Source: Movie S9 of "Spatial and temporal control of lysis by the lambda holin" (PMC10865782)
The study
The authors use time-lapse phase-contrast and fluorescence microscopy of E. coli carrying induced lambda prophages to ask what the lysis proteins (holin, endolysin, spanins) each contribute to changes in the cell.

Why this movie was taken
It is a comparison condition for a dye assay of inner membrane permeability. The E. coli MG1655 lysogen lacks the holin and endolysin genes (λ900Δ(SR)) but keeps the spanin genes. A plasmid supplies endolysin fused to the PhoA signal sequence, so it is secreted to the periplasm without holin; expression is induced with arabinose. Thioflavin-T (ThT, 10 µM), added at thermal induction, fluoresces when bound to RNA and DNA and is used to report inner membrane permeabilization. Single panel: phase contrast (grey) merged with the CFP channel (ThT, green/cyan). The methods give 2 frames/s for ThT movies, at 37°C. Printed Phase and CFP counters start at 0; their unit is not legible. Scale bar 1 µm.

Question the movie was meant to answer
Without holin, does ThT signal appear, and if so when and where relative to any change in the cell's shape or integrity?

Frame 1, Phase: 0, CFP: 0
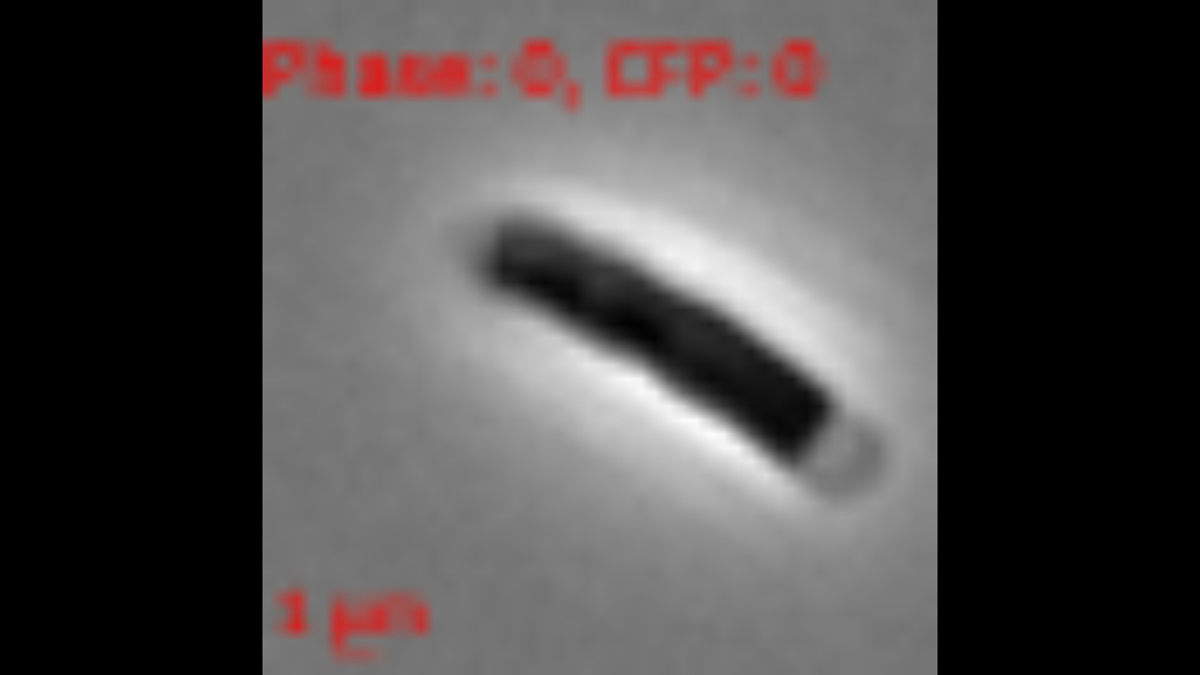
This E. coli lysogen is confined by three layers: an inner membrane holding ions and nucleic acids, a peptidoglycan wall bearing turgor, and an outer membrane that also carries mechanical load. In normal lambda lysis, holin suddenly opens large holes in the inner membrane, endolysin escapes through them to cut the wall, and spanins then disrupt the outer membrane. Here holin is absent and the PhoA signal sequence sends endolysin out through the host's secretion pathway, so the wall can be attacked while the inner membrane may still be intact. ThT tests that: it should brighten on RNA and DNA once the inner membrane becomes permeable.

The cell is already altered but has not lysed. Its cytoplasm remains dense and phase-dark along a rod, and no ThT signal is discernible, so there is no evidence yet of inner membrane permeabilization. At one pole the dark cytoplasm ends almost squarely against a pale, round, thin-rimmed bulge; the opposite pole has a much fainter grey cap. The bulge holds far less dense material than the cytoplasm, so it is probably swollen periplasm under outer membrane, with the inner membrane drawn back where endolysin has weakened the wall. A dilute membrane bleb is also possible, as phase contrast cannot identify the bounding membrane.

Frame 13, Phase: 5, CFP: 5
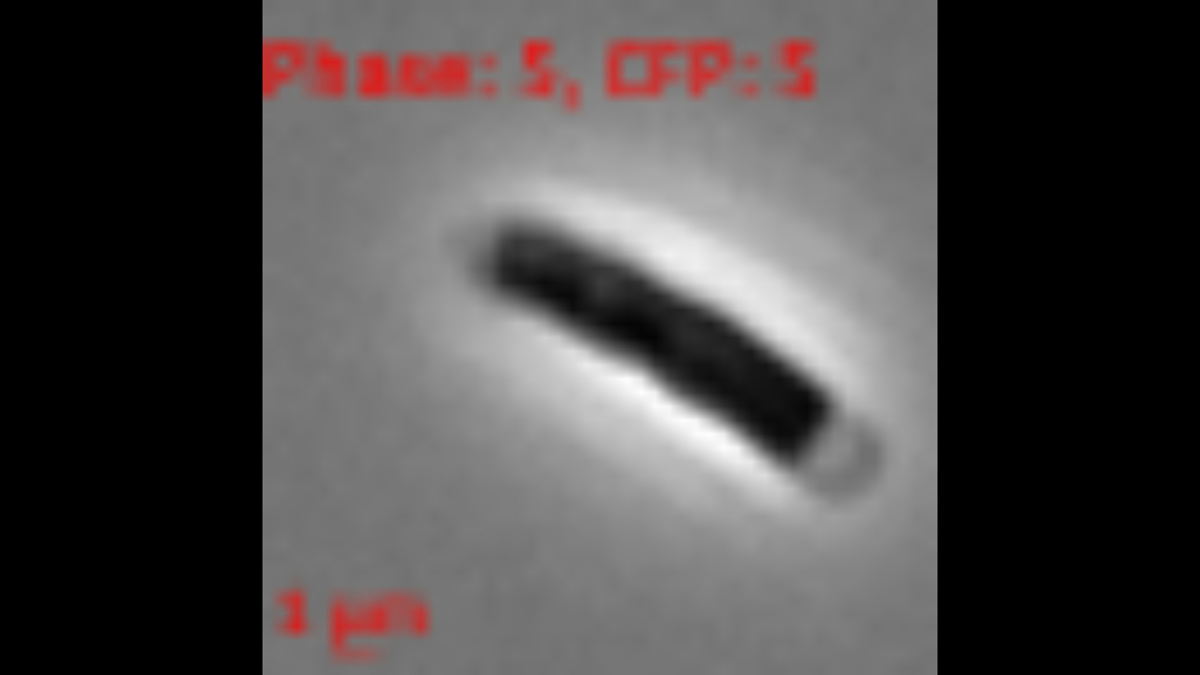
The cell keeps its contents inside a deformed envelope, but the rod is already changing shape very slowly. The dense cytoplasm shortens by about 1% over these five counts and widens by about as much, while its blunt boundary with the polar bulge stays square and the bulge neither grows clearly nor collapses. A rod that shortens as it widens is probably starting to round up because its wall no longer enforces the rod shape, as expected if secreted endolysin is cutting peptidoglycan. No ThT signal appears in the rod or the bulge, so there is still no sign of dye reaching the nucleic acids through the inner membrane.

The counter advances by 5 over about a dozen frames, which at roughly 2 frames/s suggests it counts seconds. A bulge that lasts this long is not a burst in progress; the remaining wall and the outer membrane are still carrying the load. The sharp edge of the dense cytoplasm fits an intact inner membrane separating it from the dilute bulge, though phase contrast cannot show that membrane directly.

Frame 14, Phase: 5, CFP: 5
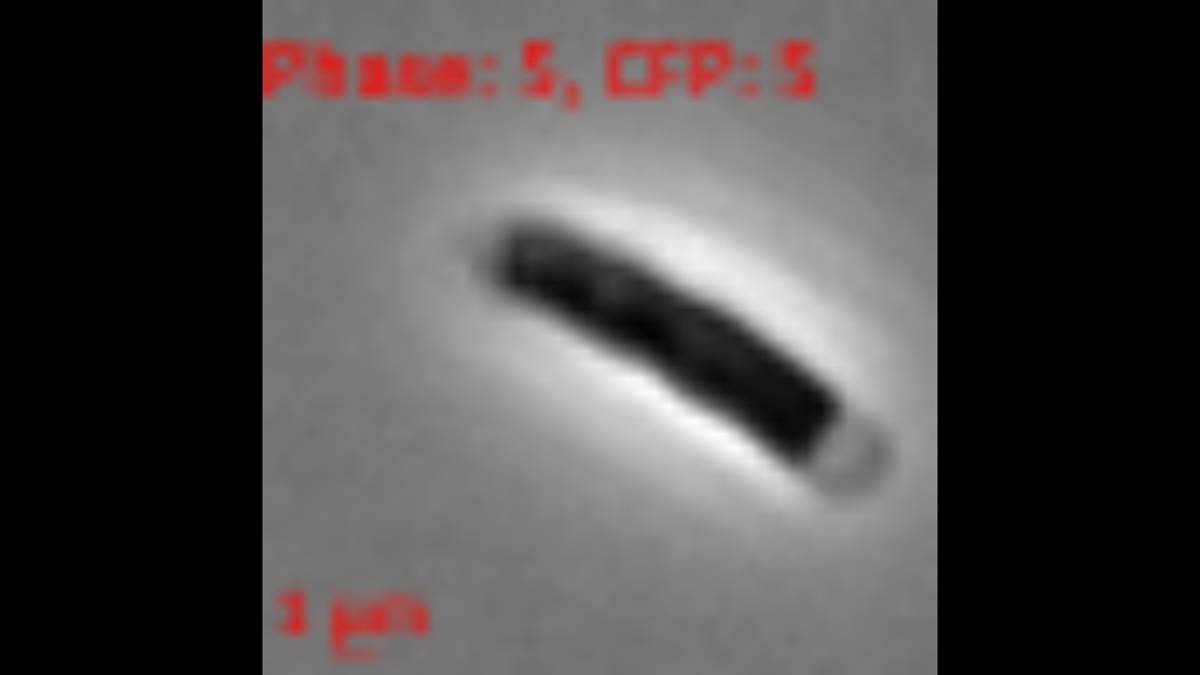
The cell does not visibly change over this interval, which is under one count of the clock. The dense cytoplasm, the polar bulge and the faint cap at the opposite pole all shift together by the same small amount, with no change in rod length or bulge size. This is movement of the whole cell or the stage, not cytoplasm pushing into the bulge or the envelope giving way.

The bulge therefore stays attached and keeps its shape, and the cytoplasm loses no phase density, so neither lysis nor leakage of bulk contents has begun. ThT signal is still absent, giving no sign of inner membrane permeabilization even though the envelope is already deformed. So far that order fits secreted endolysin weakening the wall while the inner membrane remains a barrier, but so short an interval adds little to the case.

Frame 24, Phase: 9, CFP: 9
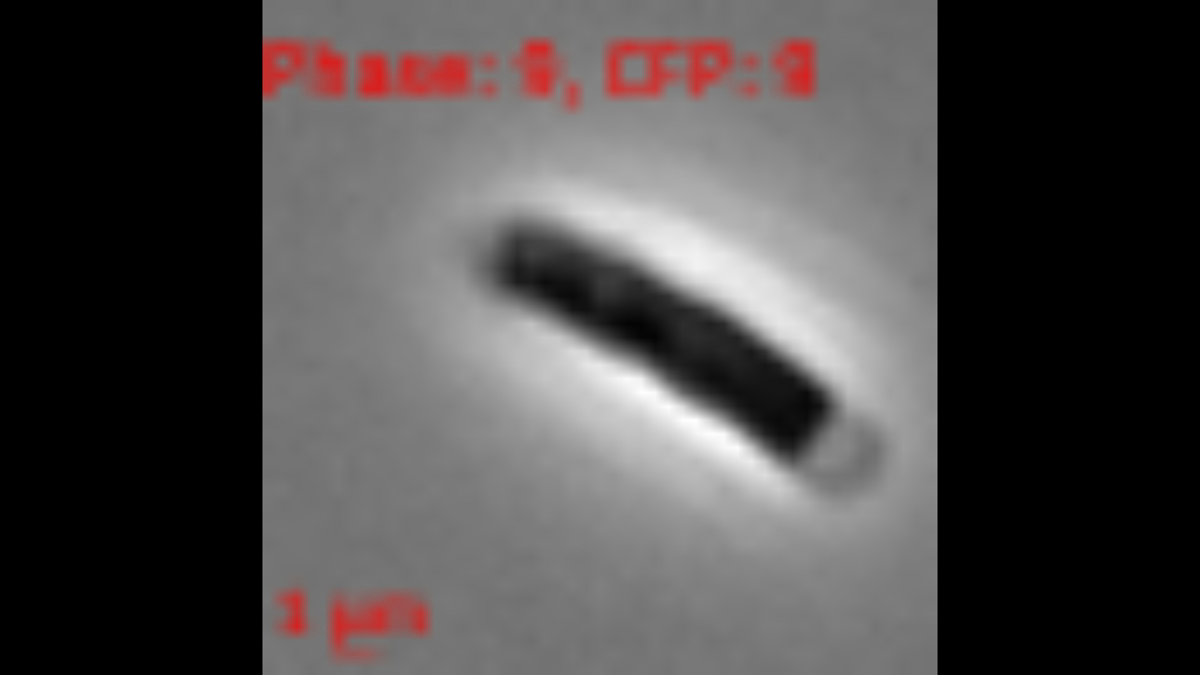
The cell stays unlysed while the rod keeps rounding very slowly through four more counts of the clock. The dense cytoplasm shortens by about another 1% and becomes slightly wider, keeping its phase density and its square edge against the polar bulge, and the bulge neither enlarges clearly nor empties. The sideways jitter is shared by the whole cell and reverses between frames, but the shortening does not reverse.

The bulge has therefore lasted at least nine counts, probably seconds, which suggests that the forces on its membrane are close to balanced. Endolysin is probably still cutting the wall, loosening its hold on rod shape without yet reaching the point where the envelope fails.

ThT signal is still not discernible, even where the dense cytoplasm meets the bulge, so the deformation continues without detectable dye binding to nucleic acids. This fits an inner membrane that has not been permeabilized, with one caution: an intact outer membrane could also slow ThT entry, so the missing signal alone does not prove the inner membrane is sealed.

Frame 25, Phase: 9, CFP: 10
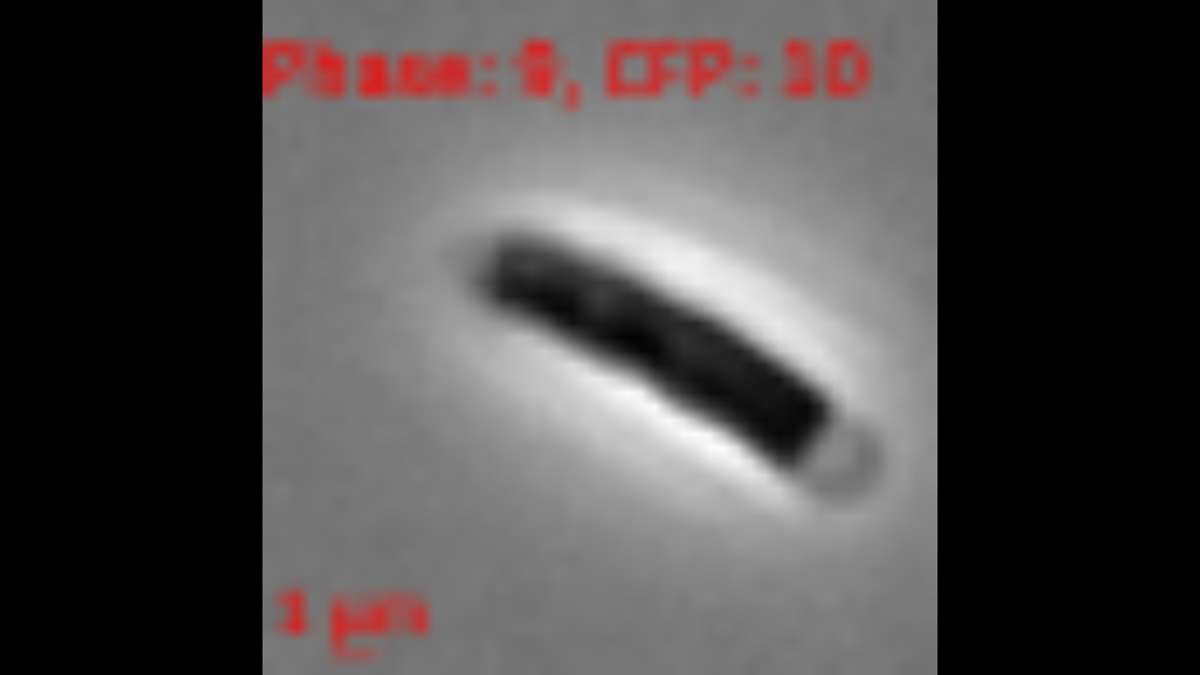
The rod swings abruptly by about 2° in this single step, pivoting near the bulged pole so that the opposite pole moves sideways by about a fifth of the rod's width. Nothing gives way: the polar bulge and the faint cap stay attached, the length of the dense cytoplasm does not change measurably, and the blunt boundary at the bulge stays sharp. Lighter and darker patches within the cytoplasm keep their arrangement, so there is no sign of contents streaming toward the bulge. The swing could be the cell slipping against its surroundings or a jolt to the sample, and it does not by itself show wall failure.

Only the CFP counter has advanced, so this is probably a fresh fluorescence reading beside the same phase time point, and it still shows no discernible ThT signal. Dye binding to nucleic acids therefore remains undetected while the envelope is visibly altered. Secreted endolysin is probably still weakening the wall.

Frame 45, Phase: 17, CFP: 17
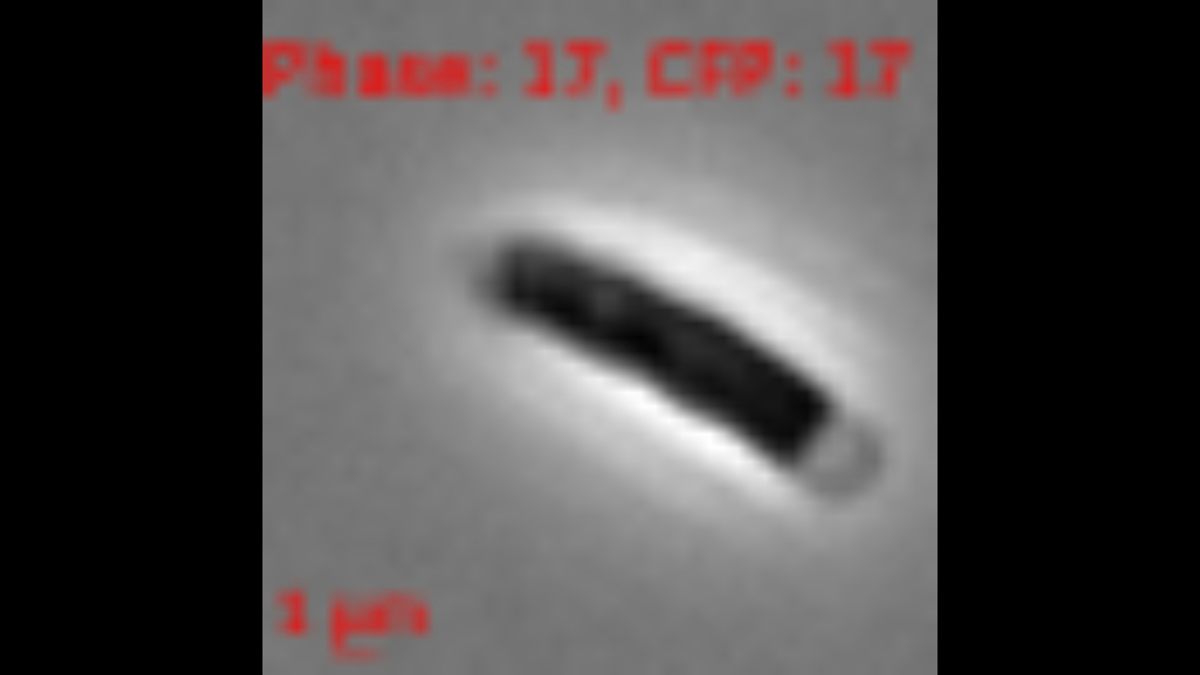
The rod goes on rounding without lysis or detectable inner membrane permeabilization over about eight more counts. The dense cytoplasm shortens steadily, by about 2.5% in this interval, while its middle widens by about 3%, so its volume probably changes little. The bulge keeps its size and its sharp boundary with the cytoplasm.

The shortening looks like a retreat of the pole opposite the bulge only because the bulge end barely moves. The paler patch inside the cytoplasm also shifts toward the bulge, by less than the far pole does, as it would if the whole rod were contracting along its length. The faint cap follows the far pole at an unchanged distance, so the inner membrane is not visibly peeling away there. A wall cut throughout its length and losing its hold on rod shape would explain this, with endolysin the probable cause.

ThT signal is still not discernible at either pole or along the rod, so the shape change comes without detectable dye binding to nucleic acids.

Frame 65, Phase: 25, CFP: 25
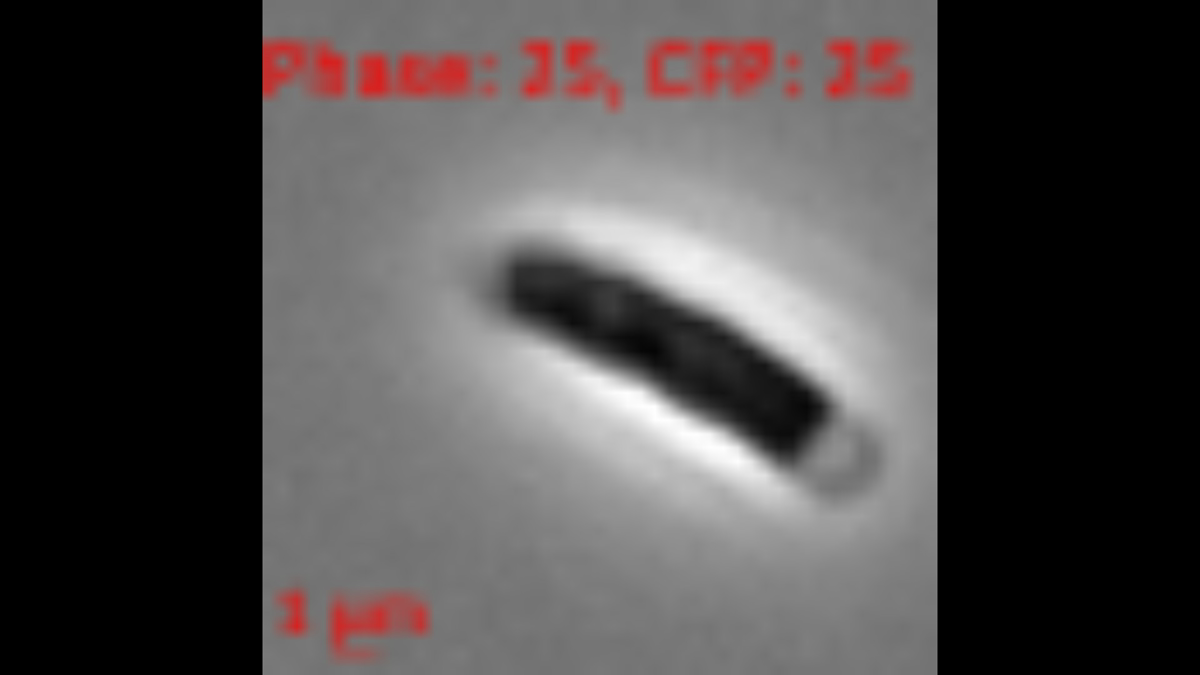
The rod keeps shortening and widening at the same slow rate, so it is still being remodelled as a whole toward a rounder shape. Over about eight counts the dense cytoplasm loses about 2% of its length and its middle gains nearly 3% in width. The paler patch inside it moves toward the bulge in proportion to its distance from the bulge, which fits contraction along the rod rather than retreat of one end.

The end opposite the bulge also becomes blunter and more sharply edged, resembling a smaller version of the boundary at the bulge. The faint cap moves in with it, however, and the space between them does not widen, so there is no evidence that the inner membrane is separating further from the outer layers there. Wall loosening by secreted endolysin is the probable cause, though the movie does not show wall cutting directly. The cytoplasm stays phase-dark, so there is no sign of bulk leakage.

ThT signal remains undetectable, so this remodelling proceeds without evidence of inner membrane permeabilization.

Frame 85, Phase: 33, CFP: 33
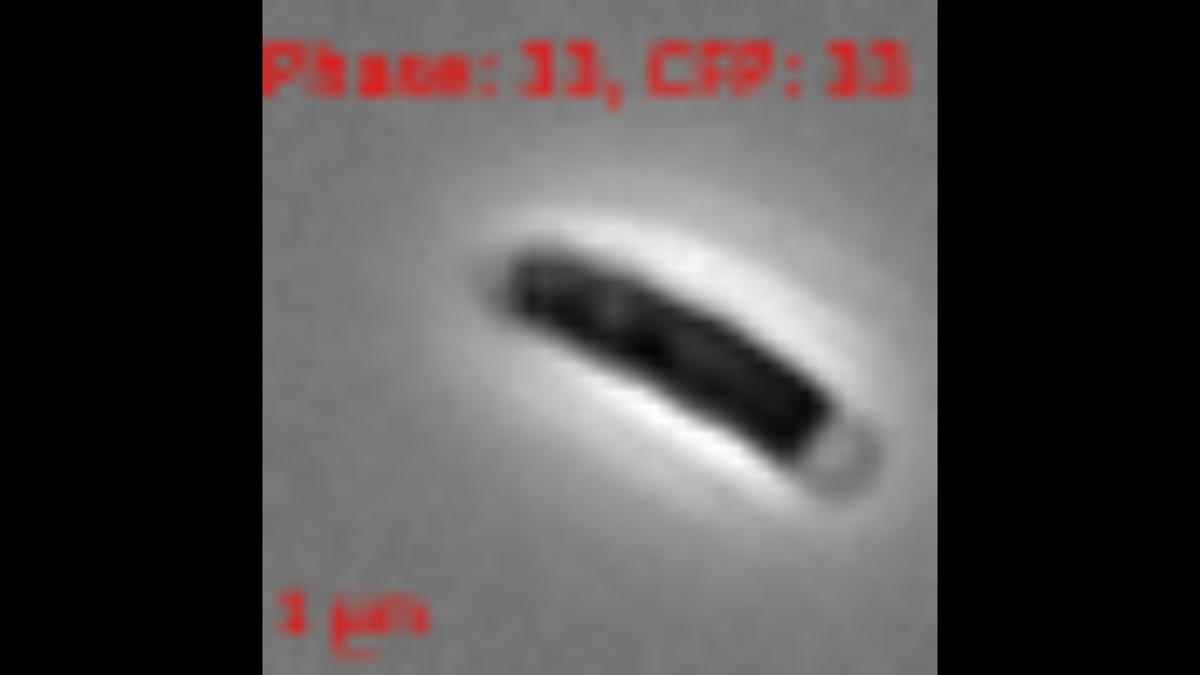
The rod contracts further, still with its contents inside. Over about eight counts the dense cytoplasm shortens by nearly 3%, bringing the total loss to about a tenth of its starting length, and its middle widens by about 1%. The end opposite the bulge becomes softer and rounder as it moves in, and the paler patch inside the cytoplasm moves the same way by a smaller amount. The bulge and its boundary with the cytoplasm do not move, and the faint cap follows the far end without a widening gap.

A tilt of the rod is unlikely to explain this: losing a tenth of its visible length would need a tilt of about 25°, which should throw one end out of focus and would not widen the rod. Rounding under a weakened wall fits better, with slight water loss possible as well. The cytoplasm remains phase-dark overall and shows no bulk leakage.

ThT signal remains undetectable, so neither the stable bulge nor the rounding is accompanied by detectable inner membrane permeabilization.

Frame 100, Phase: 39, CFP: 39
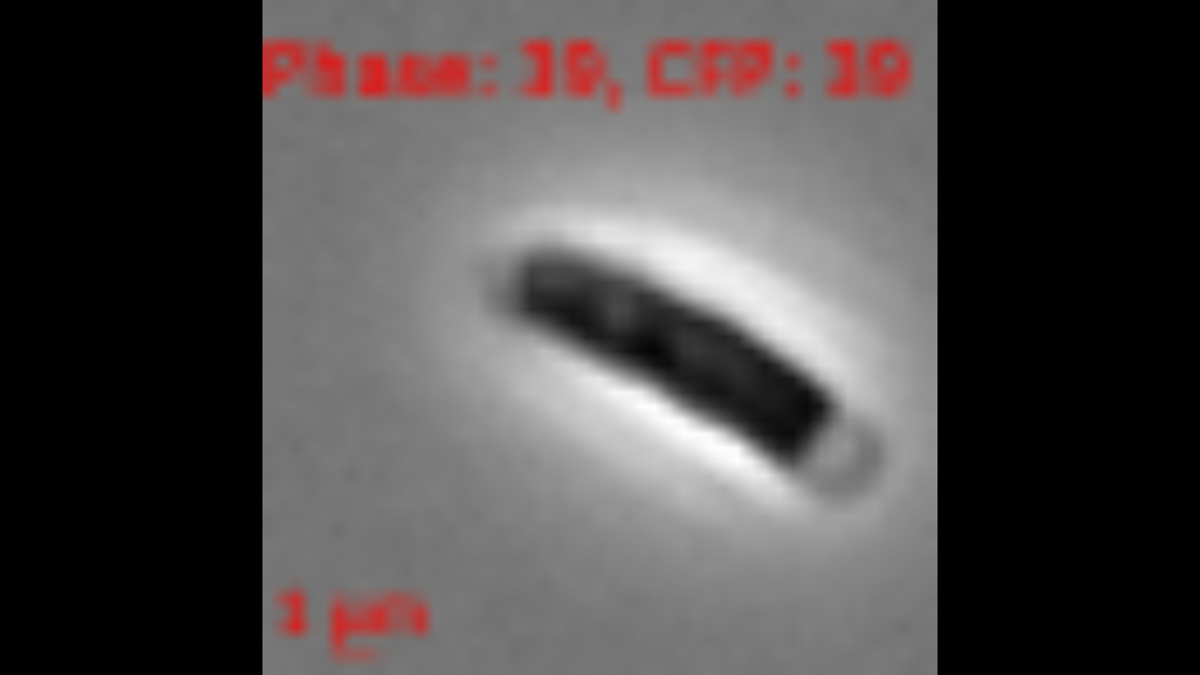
The rod continues to round up slowly, with no lysis over about six counts. The dense cytoplasm shortens by about another 2% while the bulge and its sharp boundary stay where they were, and the far end becomes slightly more square. The cytoplasm is now about 12% shorter than at the start and about 7% wider on average, so the estimated volume of the dense rod is nearly unchanged. That argues for a change of shape rather than loss of water or contents.

The cell is probably carrying the same contents in a wall that resists its pressure less and less, which is what endolysin cutting would produce. In another movie of this paper, rods secreting endolysin shorten and widen into spheres, so this slow contraction is probably an early stage of the same rounding. The faint cap keeps its distance from the dense end. ThT signal is still undetectable, so the rounding comes without evidence of inner membrane permeabilization.

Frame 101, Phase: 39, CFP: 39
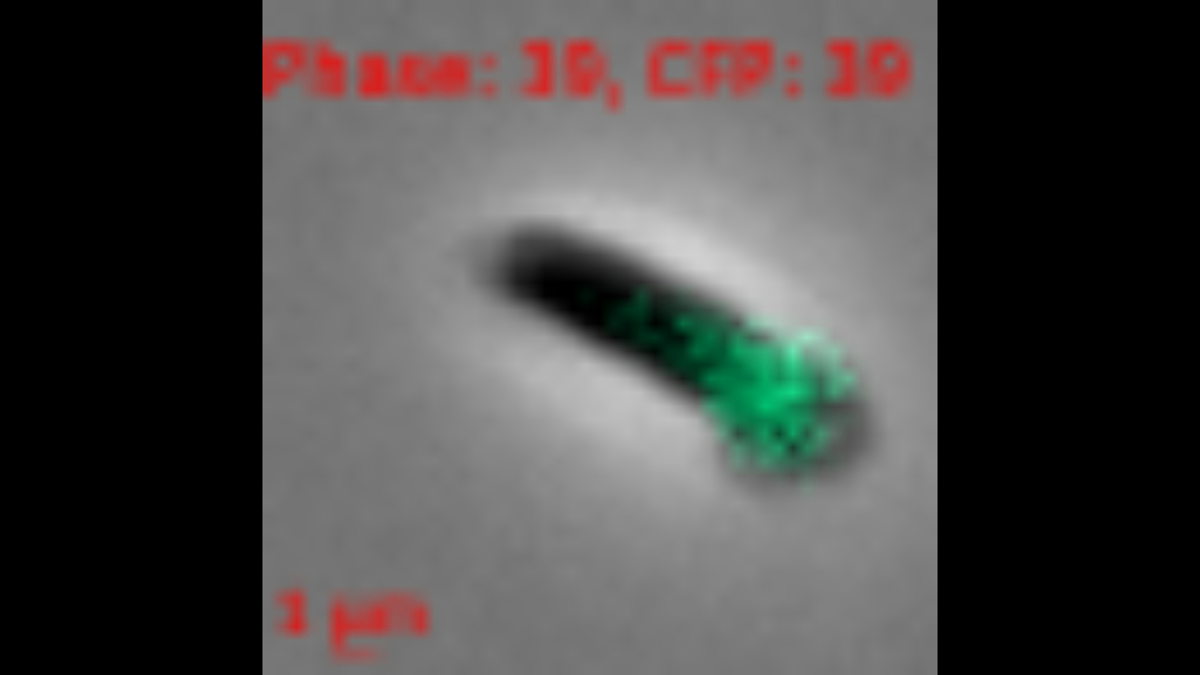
The cell abruptly fails at the pole with the bulge, and ThT signal appears there for the first time, within less than one count after about 39 counts of slow rounding. The square boundary between cytoplasm and bulge is gone. The dense cytoplasm at that end has broadened by about a third and pushed into the bulge, still strongly phase-dark, with only a small pale remnant left at the tip. ThT is strongest in this swelling and fades along the rod, and the opposite half is almost unlabelled.

This gradient suggests that the inner membrane broke locally, letting dye meet RNA and DNA from that end. Most of the signal lies over cytoplasm that is still dense, so dye binding is detected before the bulk of the contents is lost. Without holin, the probable cause is mechanical: endolysin weakened the wall until turgor tore the membrane. Signal and bursting arrive in the same frame, so their order cannot be resolved, but the bulge clearly came long before detectable ThT.

The far pole moves outward by about a third of the rod's width, so the dense rod lengthens by about a tenth at the moment of failure. This may be recoil or a sudden release of the strain that had built up as it shortened.

